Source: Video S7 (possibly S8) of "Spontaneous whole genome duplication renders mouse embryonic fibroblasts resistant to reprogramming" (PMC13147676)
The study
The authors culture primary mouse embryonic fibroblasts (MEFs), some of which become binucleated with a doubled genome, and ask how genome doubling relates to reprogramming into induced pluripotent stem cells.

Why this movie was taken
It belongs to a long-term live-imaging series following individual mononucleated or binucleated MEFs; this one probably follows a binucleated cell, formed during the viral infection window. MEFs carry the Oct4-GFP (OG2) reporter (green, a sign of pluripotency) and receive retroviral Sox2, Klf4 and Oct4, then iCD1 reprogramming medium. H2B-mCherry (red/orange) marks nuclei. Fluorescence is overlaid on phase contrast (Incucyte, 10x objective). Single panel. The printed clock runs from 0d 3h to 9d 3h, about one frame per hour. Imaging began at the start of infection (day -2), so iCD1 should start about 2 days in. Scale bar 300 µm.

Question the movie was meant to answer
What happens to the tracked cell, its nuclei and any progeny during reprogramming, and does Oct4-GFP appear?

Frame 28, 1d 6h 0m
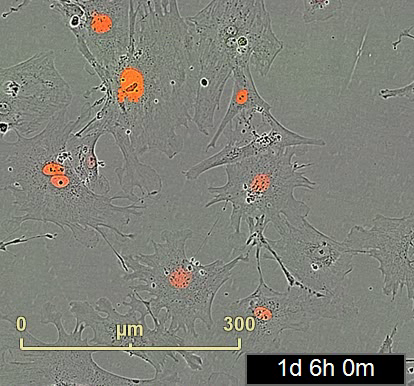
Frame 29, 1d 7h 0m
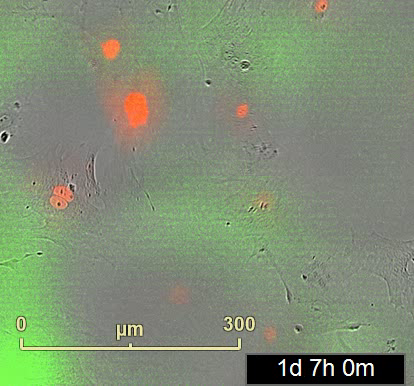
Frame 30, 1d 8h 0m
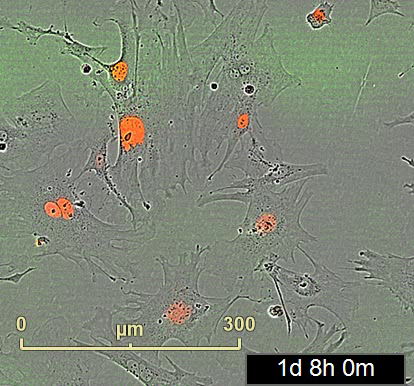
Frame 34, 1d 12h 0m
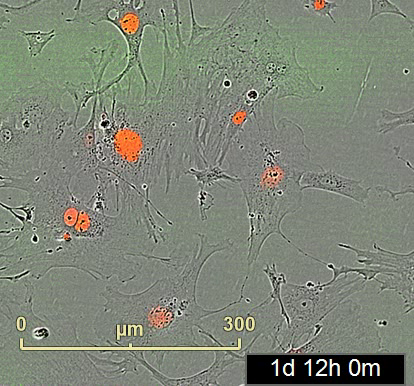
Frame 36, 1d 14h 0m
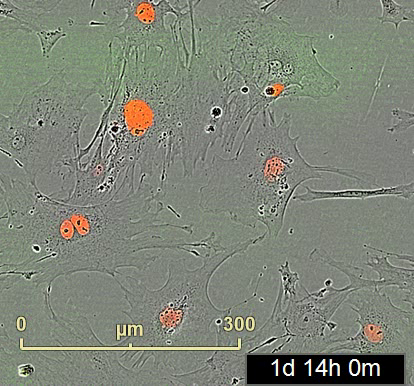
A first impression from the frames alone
Both presumed tetraploid sisters stop dividing together, one cell cycle after genome doubling. Seen: the binucleate cell divides at 1d 3h-1d 5h, and both single-nucleated daughters then stay spread with no visible division to 9d 3h, about 190 h. In the same field a labelled group multiplies from 5d 2h. Known: p53-dependent arrests can be inherited by both daughters of a stressed mother cell, and extra centrosomes can trigger such arrest (PMC5287111). Inference: the arrest follows the division of the binucleate cell, not binucleation itself, and its concordance suggests a shared maternal cause such as a stressed mitosis, inherited damage, centrosome load or equal factor dose. That would be a delayed, heritable barrier to reprogramming. One pair cannot separate this from coincidence or general MEF senescence.

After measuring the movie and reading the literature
Both daughters of a doubled cell stop dividing
A mouse fibroblast that failed to split in two divided successfully about 18 hours later, and neither of its two daughters was seen to divide in the remaining eight days, which is the "quiescent daughters" outcome the source paper already shows with this very cell.

What cannot be tested comes first: the movie holds no readout of ploidy, p53, DNA synthesis or centrosomes, and no matched mononucleate sister pairs. The proposed cause, a heritable maternal barrier, is therefore untested. What is seen is one family.

The tracked fibroblast enters mitosis at clock 0d 9h, fails to cleave and becomes binucleate. About 18 h later it contracts and separates its chromatin, leaving two single-nucleated daughters at 1d 5h. Neither of the two divides by 9d 3h: hourly crops and a nuclear tracker (186 and 181 frames) show one nucleus in each, without rounding or splitting. Local contrast reads 53-62 on the dividing mother and a median of 41-44 on the sisters, but it overlaps at some debris-laden or granular late frames, so the pictures carry the conclusion. A labelled group elsewhere multiplies, so divisions are visible.

This is the source paper's own result. Fig. 2B Case 3 is this cell, with matching times and arrows on both daughters to the end; the text calls them quiescent and Fig. 2D puts this fate near 30%. Binucleate MEFs carry more p53 and gamma-H2AX, and p53 knockdown lets a small fraction, about 1.3%, form colonies.

A second mother, in MOESM10, also gave two daughters not seen dividing over about 80 h at coarse sampling, though one is reported to die. Two pairs, one loosely sampled, cannot be told from high background arrest. Static binucleate cells (Case 1) speak against arrest requiring the division, and neither mitosis looks prolonged. Wild-type MEFs were known to arrest through p53/p21 after cytokinesis failure (PMC554097), and most tetraploid mouse fibroblasts to be removed through p53 after mitosis (PMC3248137).

One detail is unremarked in the paper. The sisters' nuclei start alike (356 and 363 pixels) and end unlike (195 and 459), the lower lobed from about frame 80 and about twice as red. Against reading this as DNA synthesis, the lower's red had first dropped by more than half and never passed its starting value. It also counts against one shared sister state. DNA content, EdU and p21 in many sister pairs from binucleate and mononucleate mothers would settle this. Confirmed, but already in print.

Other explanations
(1) General MEF senescence or medium arrest independent of ploidy (about 40%): neighbours, including unlabelled large flat cells, also show no obvious division (not counted), and only about 5% of mononucleate P3 MEFs form colonies. Against: no excess SA-beta-gal in binucleate over mononucleate MEFs neither favours nor excludes it. (2) Coincidence of two independent arrests: cannot be separated from inheritance with one tracked pair, and is expected if background arrest is high; overlaps with (1). (3) Missed division: under 3% (hourly crops). (4) Long-mitosis surveillance (USP28/53BP1): under 10%, no visible delay. (5) PIDDosome/extra mother centrioles: a possible upstream cause of the p53 arrest; untested. (6) DNA synthesis without mitosis in the lower sister: about 10%, see novel case.

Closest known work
PMC13147676 (source, opened): nearest; same cell, same outcome. Left over: sister-pair statistics and the nuclear divergence. PMC554097 (opened, passages): wild-type MEFs arrest in G1 after blebbistatin cytokinesis failure, p53/p21-dependent, but binucleates cycle when minimally manipulated; scores the binucleate cell, not its daughters. PMC3248137 (opened, passages): most tetraploid mouse fibroblasts are eliminated through p53 after unequal mitosis, rare bipolar dividers persist; bulk lines, no reprogramming, no sister pairs. That bipolar dividers persist there differs from this apparently two-way division followed by no further division. PMC5287111 (opened, passages): PIDDosome-p53 arrest from extra mother centrioles after cytokinesis failure; no sister fates in those passages. Seen only as search openings: PMC5364389, PMC10359942, PMC12550545 (mother's state setting daughter quiescence in other cells).

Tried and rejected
First red-minus-blue tracker lost the lower sister to scale-bar text, discarded; red-minus-green tracker used instead. Missed mitosis: rejected. SD peaks: upper at 177 and lower at 131-138 are debris; later lower values of 52-53 have no rounding in the crops. Prolonged mitosis: no support at 1-h sampling. The multiplying group as a ploidy control: rejected, origin and ploidy unknown. Endoreplication from rising red: weakened, since red had first fallen by more than half. Non-dividing neighbours were not counted, and MOESM14's pair was not tracked.

